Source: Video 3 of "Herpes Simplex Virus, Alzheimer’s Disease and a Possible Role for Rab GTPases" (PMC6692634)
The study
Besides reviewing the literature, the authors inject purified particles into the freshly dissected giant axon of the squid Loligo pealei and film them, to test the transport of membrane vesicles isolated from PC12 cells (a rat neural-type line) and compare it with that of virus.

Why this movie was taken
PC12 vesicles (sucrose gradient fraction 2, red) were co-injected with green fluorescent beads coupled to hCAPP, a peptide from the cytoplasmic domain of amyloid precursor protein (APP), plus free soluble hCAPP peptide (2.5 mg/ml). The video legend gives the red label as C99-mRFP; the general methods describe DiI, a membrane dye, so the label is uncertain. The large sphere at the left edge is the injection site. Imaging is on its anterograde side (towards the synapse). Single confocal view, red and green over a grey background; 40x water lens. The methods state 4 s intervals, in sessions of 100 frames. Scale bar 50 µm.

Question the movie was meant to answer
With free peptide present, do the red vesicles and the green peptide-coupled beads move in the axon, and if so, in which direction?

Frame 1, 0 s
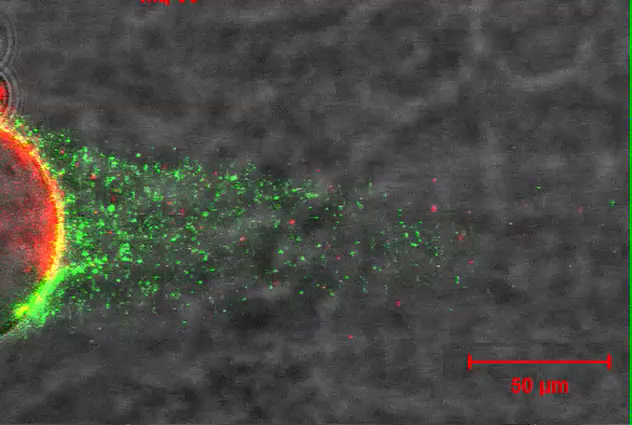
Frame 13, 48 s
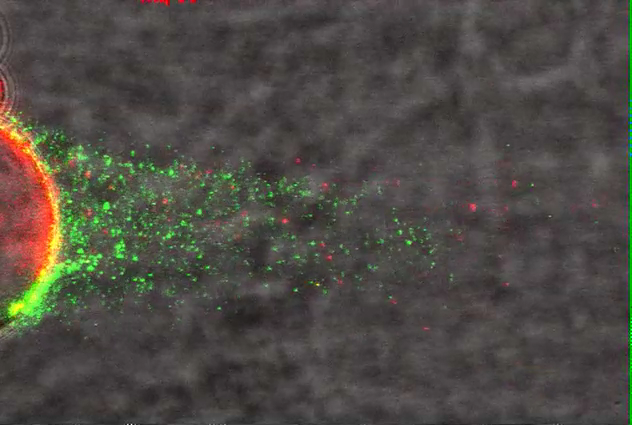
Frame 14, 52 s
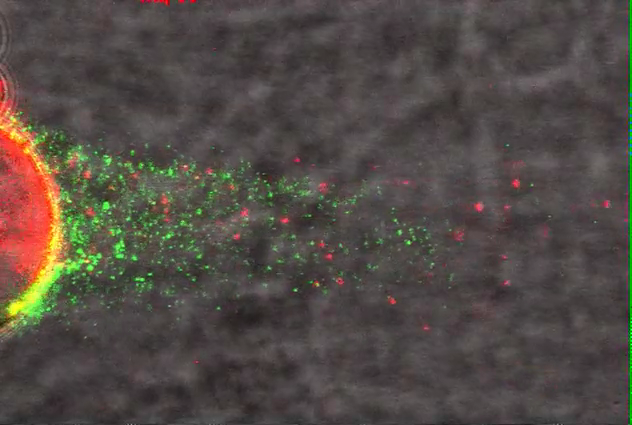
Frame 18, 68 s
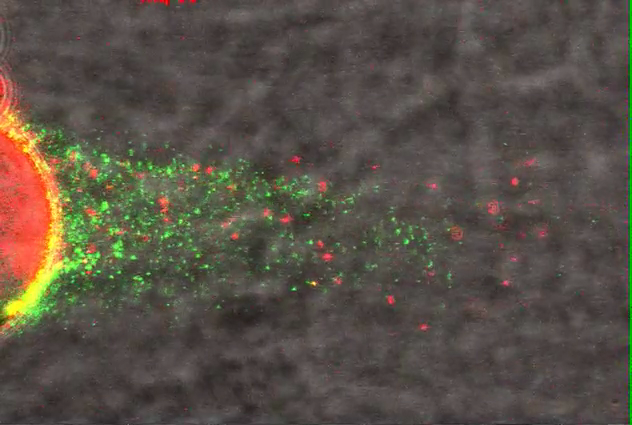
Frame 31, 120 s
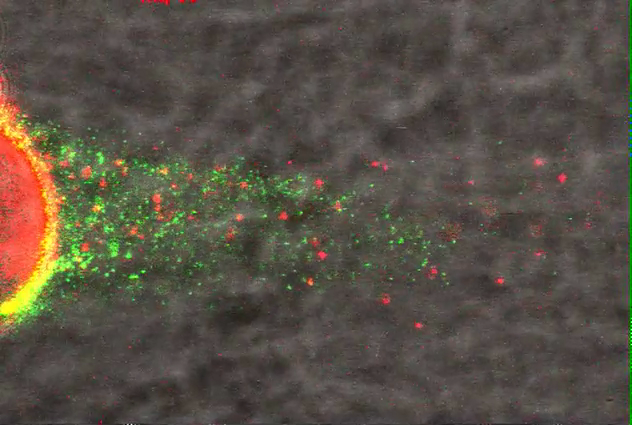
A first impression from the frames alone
Vesicles keep running toward the synapse despite excess free APP tail peptide, although their label may itself be an APP fragment. Frames show repeated anterograde runs (about 0.5-2 µm/s) past beads that make no net advance. Established: C99 is the C-terminal APP fragment and contains the cytoplasmic tail that hCAPP is taken from. Inference: if the label is C99-mRFP, moving cargo carries the same tail that the free peptide should outcompete, so either that tail is not the vesicles' main motor link (for example masked by the tag or backed up by Rab or other adaptors), or the peptide is too dilute away from the injection site. If the label is DiI, the paradox weakens.

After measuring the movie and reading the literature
Vesicles still move despite free APP peptide
In one filmed squid giant axon, injected rat-cell vesicles made 28 detected bursts of movement toward the synapse and at most one the other way, while beads carrying an APP tail peptide stayed put in the presence of free peptide; the paper already reports and explains this.

The experiment that would settle the mechanism, peptide-free vesicles on the same side of the axon, is not among the paper's movies, and neither is a dose series or an active-bead control. What follows is one axon.

Purified rat-cell vesicles and beads bearing an APP tail peptide were injected together with free peptide. The whole scene, beads included, slides about 12 µm toward the injection sphere, so runs toward the synapse go against the drift. Kymographs show red staircases of runs and pauses beside near-straight green lines, and a strip shows one vesicle passing still neighbours. I counted 28 anterograde runs on 25 tracks and one retrograde hit, which shows no clear mover by eye. Most red tracks do not run. Mean run speed is 0.34-1.02 µm/s, with 4-second peaks to 1.68, somewhat below the first reader's range. Beads gave 5 anterograde and 4 retrograde hits in about twice as many observations; the longest is a colour artefact of a red vesicle. Implants show that bright moving beads would be found (21-23 of 24), but beads of median brightness in the plume only in 13 of 24, so a few dim movers there could be missed.

The interpretation is the authors' own. This video's legend says soluble peptide can inhibit coupled beads but not endosomes displaying the full C-terminus with other motor-recruiting molecules such as JIP1; Fig. 1B shows the same. The first reader adds that the label may itself be an APP fragment. The conflict between DiI and C99-mRFP is real but not decisive, because APP is blotted in fraction 2, though from infected cells.

Redundant motor links remain the likeliest reading, but untested. JIP1 is a doubtful backup, since its loss leaves APP transport intact in rat neurons. A larger APP tail fragment slows endogenous transport in extruded squid axoplasm, in a different construct and preparation.

One measurement speaks against a flat 'no inhibition': runs per 1000 detections rise from 0.7 near the sphere to 9.5 at the front (3 against 12 runs). Peptide gradients would do this, but so would movers collecting at the front, and dim plume movers are probably under-detected. Where runs are commonest, beads are also sparse, so they do not prove peptide is active there.

Observation confirmed; interpretation partly supported and already in print in the source; low novelty.

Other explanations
1. Peptide too dilute where vesicles run. For: run rate rises about 10-fold with distance (3, 4, 9, 12 runs), and 12 of 28 runs are at x>450, where beads are sparse and so poor witnesses. Against: beads still at x 320-450 where 9 runs occur; a small peptide should outspread beads (inference); movers are naturally enriched at the front. About 20-25%.
2. Movers bear no APP/C99, label being DiI. For: main text and Methods say DiI; only the S3 legend says C99-mRFP. Against: APP is in fraction 2. Unresolved; about 20%.
3. Beads inert or stuck for reasons other than peptide. No active-bead movie in this paper; the inhibition claim rests on the cited 2006 paper, which I could not open. About 20%; can coexist with the others.
4. Flow, drift or splices. Against: drift is opposite, neighbours stay still, runs pause and resume. Under 3%.
5. Gain change or bleed-through. Runs occur before and long after frames 13-18. Under 2%.

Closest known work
Nearest opened: PMC6692634 (the source): same observation and same interpretation. Left as new: run, speed and bead counts, and the distance gradient; the label caveat is the first reader's.
PMC3889811 (passages read): APP-EGFP moves normally after JIP1 knockdown, calsyntenin-1 as another link; same redundancy idea, but rat neurons and knockdown; argues against JIP1 as the essential backup.
PMC10572015 (passages read): GST-AICD at 100-500 nM inhibits fast transport in extruded squid axoplasm, needing an NPTY-containing sequence; here vesicles run despite tail peptide, but construct, preparation and exposure differ.
PMC4729464 (passages read): APP clusters at the organelle-microtubule interface in squid; cites the bead work; no competition test seen.
PMC3069030 (passages read): APP-mRFP with virus in epithelial cells.
PMC1621108, Satpute-Krishnan 2006: not available, not read. Seamster 2012: searched, not found, not read.

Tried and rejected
Drift, flow, gain change and frame jumps as cause of the runs. A loose linker gave 72 red tracks over +5 µm and 39 below -5 µm, mostly in the crowded plume; the stricter criterion gave 28 and 1, while implanted backward runs were recovered 18-24/24, so most of the 39 were probably linking errors, not each checked. Bead motility: 5 and 4 hits, one traced to a red vesicle. The 30/30 bead control was replaced by a stricter, dimmer one that lowers confidence in the plume. First bead-drift script failed and was rerun.

